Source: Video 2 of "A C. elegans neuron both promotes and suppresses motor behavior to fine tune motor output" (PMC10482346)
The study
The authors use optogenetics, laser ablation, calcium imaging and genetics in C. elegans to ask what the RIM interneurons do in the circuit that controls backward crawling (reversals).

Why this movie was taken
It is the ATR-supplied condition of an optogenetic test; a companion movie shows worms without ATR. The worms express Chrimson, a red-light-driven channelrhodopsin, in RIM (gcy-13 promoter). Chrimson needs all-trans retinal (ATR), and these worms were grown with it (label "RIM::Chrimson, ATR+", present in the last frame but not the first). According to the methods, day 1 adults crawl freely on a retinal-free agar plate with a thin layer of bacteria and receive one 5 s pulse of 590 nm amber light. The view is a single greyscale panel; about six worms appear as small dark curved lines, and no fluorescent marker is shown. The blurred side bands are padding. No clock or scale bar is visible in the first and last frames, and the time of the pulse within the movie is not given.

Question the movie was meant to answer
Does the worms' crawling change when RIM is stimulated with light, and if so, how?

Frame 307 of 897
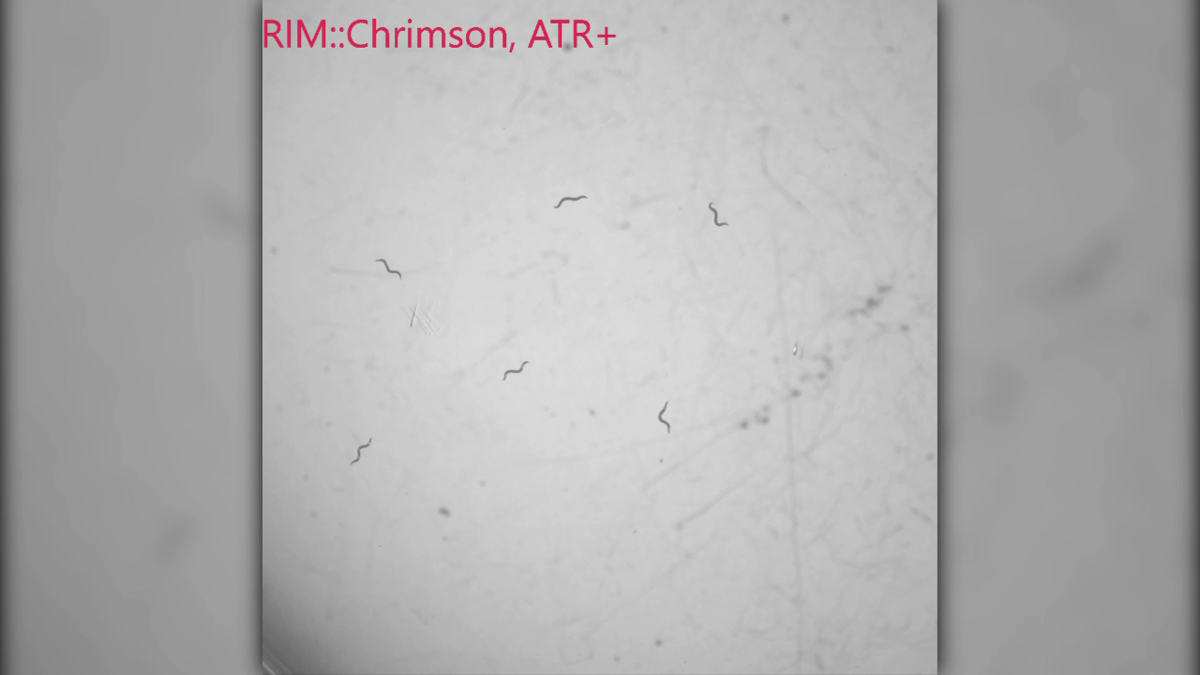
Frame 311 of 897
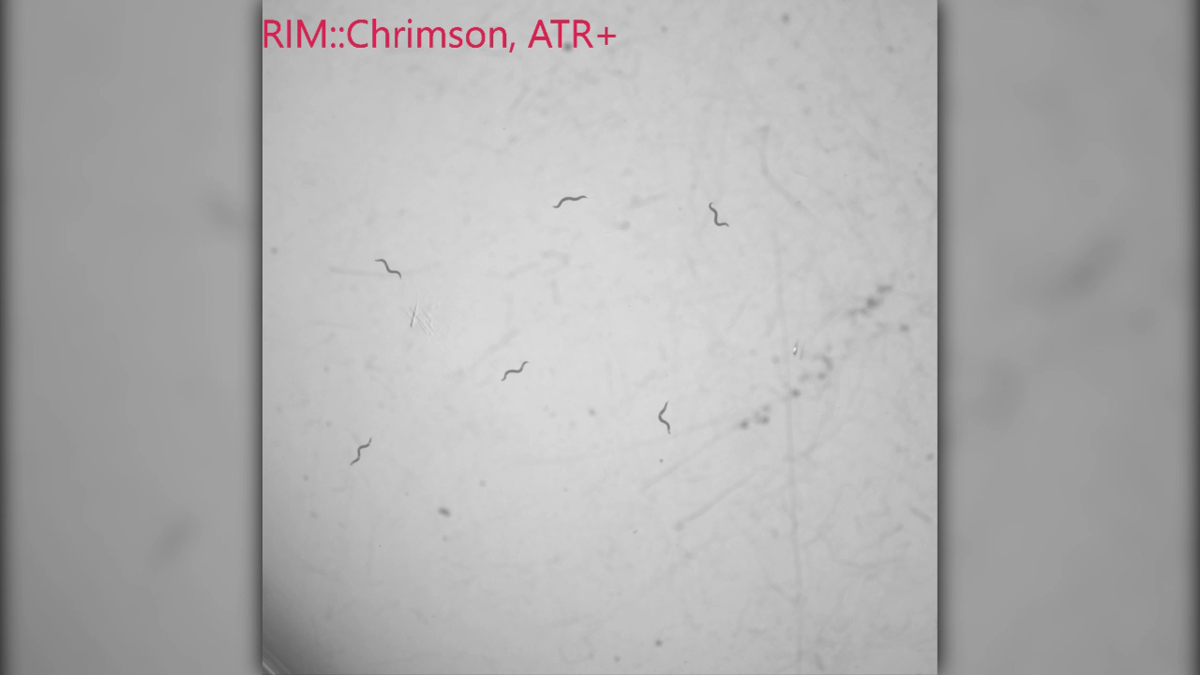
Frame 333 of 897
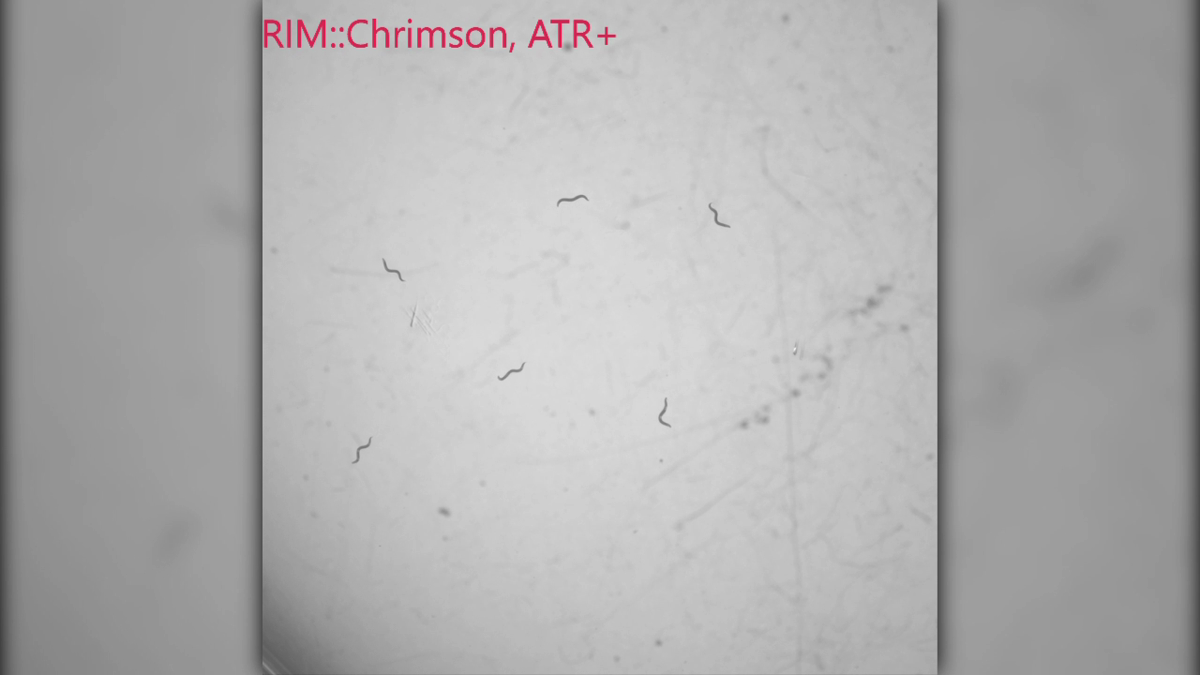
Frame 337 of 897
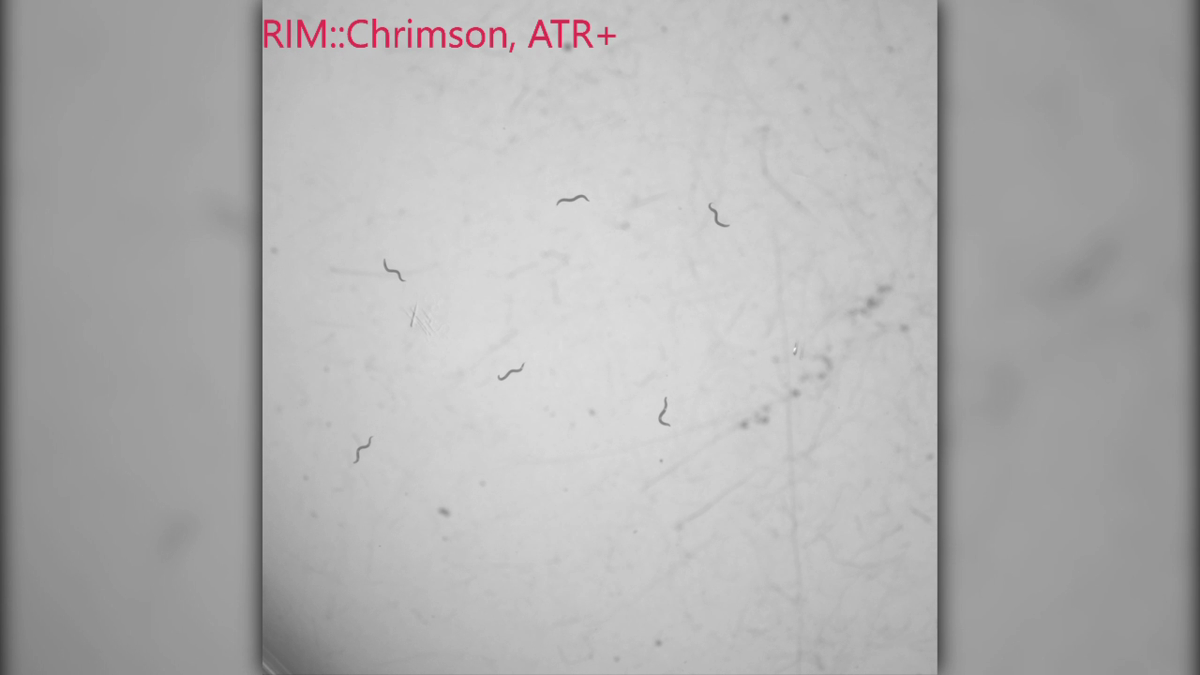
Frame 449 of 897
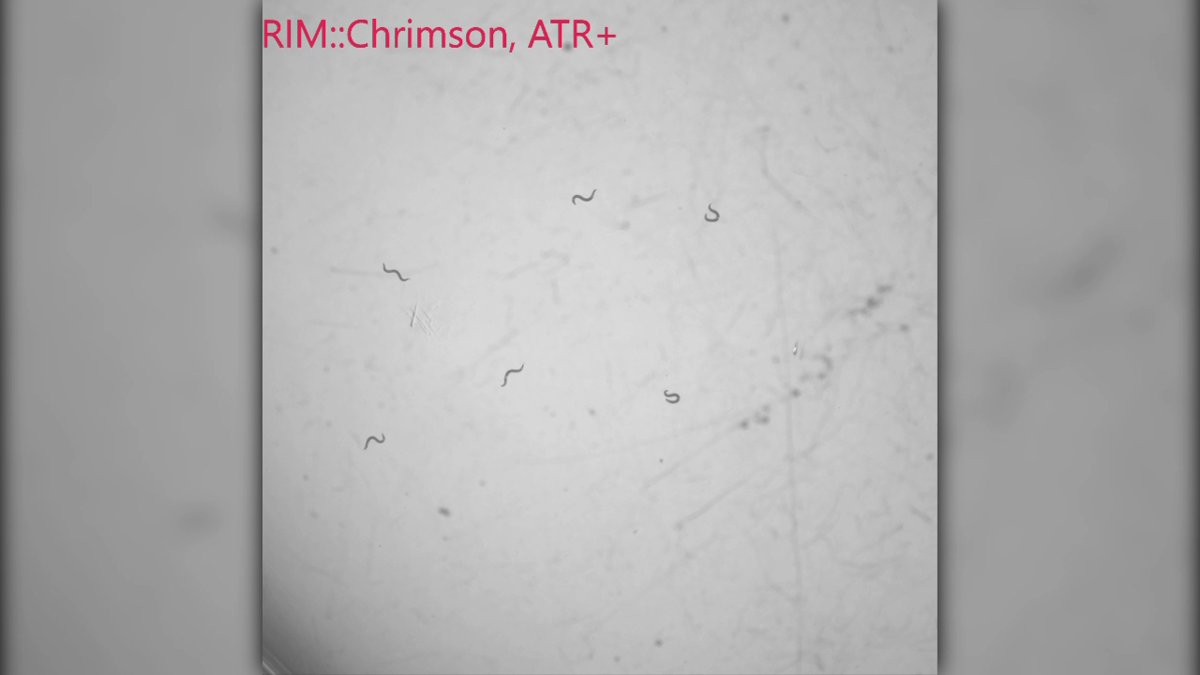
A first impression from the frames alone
Reversals end, and sometimes restart, while RIM is presumably still driven. Seen: the plate stays bright to about frame 479. The upper right worm leaves its reversal from about frame 381, the upper left at about 393, and the uppermost and central at about 417. The lower left backs a second time from about 409, and the central from about 465. Only the lower right backs through the whole pulse. Inference: RIM drive starts reversal but does not clamp it. Waning Chrimson current, delayed RIM chemical inhibition of AVA, or a timed hand-over to turning or forward neurons could each end the bout. Two re-entries fit repeated switching better than a simple one-way loss of drive, but six animals cannot decide.

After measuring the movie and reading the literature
Worms stop backing before the light ends
Light that switches on one pair of worm neurons starts backward crawling, but five of six worms in this movie stopped backing while the light was still on, as the authors' averaged speed curves already partly show.

RIM is a pair of interneurons active when C. elegans backs up. Driving them with light starts a reversal; the question is whether continued drive keeps the worm in reverse. The tests that would show why it does not (calcium in RIM and AVA during the pulse, different pulse lengths) cannot be made here, so the cause below is inferred.

What is seen: the plate is lit at a steady level from frame 307 to 479. Five of six worms ended their first reversal in that time, after 1.7 to 3.3 s at an inferred 30 frames per second. Four of these five were tracked continuously; the upper right worm was leaving an omega turn at onset and its head was identified by eye. The sixth, lower right, seemed to back throughout, but about 2 s of that was judged by eye. The reader missed that the central worm started backing only 1.9 s after onset. None of six worms without retinal changed direction.

Two of six worms backed again before light-off. In the lower left this followed little more than a pause. In the central worm it followed a clear forward bout, but began only 0.3 to 0.5 s before light-off. Against a spontaneous rate of 1.02 per minute, two events have a chance probability of 0.022, the clear one alone 0.20. Re-entry is therefore not established.

The source paper plots mean velocity. Fig 1E declines within the light to near zero at its end. Figs 2C and 2E also decline early but are still negative when the drawn bar ends, and the bars differ between figures, so the published averages support decline more firmly than completed recovery. The text does not discuss it.

On cause, AVE and AVA driven by the same opsin hold or deepen reversal to the end of the light. With AVA/AVE ablated, RIM drive still stops worms for about the whole pulse. These argue against simple loss of RIM drive, but different thresholds, and RIM calcium that normally follows reversals, keep it open. Blocking RIM chemical release does not visibly prolong the mean reversal, and Sordillo and Bargmann found that RIM transmitters lengthen evoked reversals, so delayed RIM inhibition is poorly supported. I favour termination downstream of RIM at about 50 per cent. Only one of five early enders made an omega turn, so hand-over to turning is not general here.

The observation is sound for these six worms and largely visible in the paper's averages; the mechanism is untested.

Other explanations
1. Fading RIM drive (Chrimson current or RIM response dropping below the reversal threshold): 32 per cent. For: simple; pausing may need less drive than reversing; RIM calcium follows reversals. Against: sustained stop in AVA/AVE-ablated worms, AVE/AVA plateaus, re-entry in 2 of 6. Not excluded.
2. Delayed RIM chemical inhibition of AVA: 8 per cent. For: the paper's discussion suggests early promotion then suppression. Against: with RIM::TeTx the mean reversal decays at least as fast (Fig 2C; read by eye, no test of decay), and Sordillo and Bargmann found light-evoked reversals shorter without RIM glutamate or tyramine. Their work and this paper use different strains and food.
3. Lamp change or response to light itself: 5 per cent. Against: flat plateau; 0 of 6 ATR- worms respond.
4. Tracking or head-tail error: 5 per cent for the main result. Two worms needed head assignment by eye; the other four were tracked continuously and all four ended their first bout in the light.

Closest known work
Nearest: PMC8570696 (Sordillo and Bargmann 2021, opened in passages). 20 s RIM::ReaChR pulses; length and duration of evoked reversals; RIM glutamate, tyramine and gap junctions all lengthen them; only the first reversal begun in each pulse is scored. Same: evoked bouts have a measured length under continued light. Differs: opsin, off food, longer pulse; re-entry not analysed in the passages read. I did not see its Fig 7 plots, so whether bouts there end inside the light is unread.
PMC10482346 (source, opened): mean velocity decays within the light.
PMC7338056 (Wang 2020, opened in passages): turning-neuron inhibition lengthens reversals; AIB or RIM driven for varying durations for turn probability. No statement found on RIM bouts ending in light.
PMC3970007 (opened in passages): not a match.
PMC10617738, PMC6478929: search openings only.
Left as new: single-worm timing, and 1 clear plus 1 weak re-entry in 6 worms.

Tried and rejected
Fading or pulsed light: plateau flat; bumps also in ATR-. Second bouts begin near bumps at 401 and 467, but other bumps and reversals do not match; no link claimed. Automatic head sign for upper right (in the pulse) and lower right (after it): rejected on close view. Looser midline filter and shorter window: gap in lower right stays. Lower left 'forward' gap downgraded to a pause. My earlier wording that the published averages simply repeat the finding is withdrawn after Fig 2E. First crop missed the worm. Searches for remembered work on motor-state timing found nothing closer.

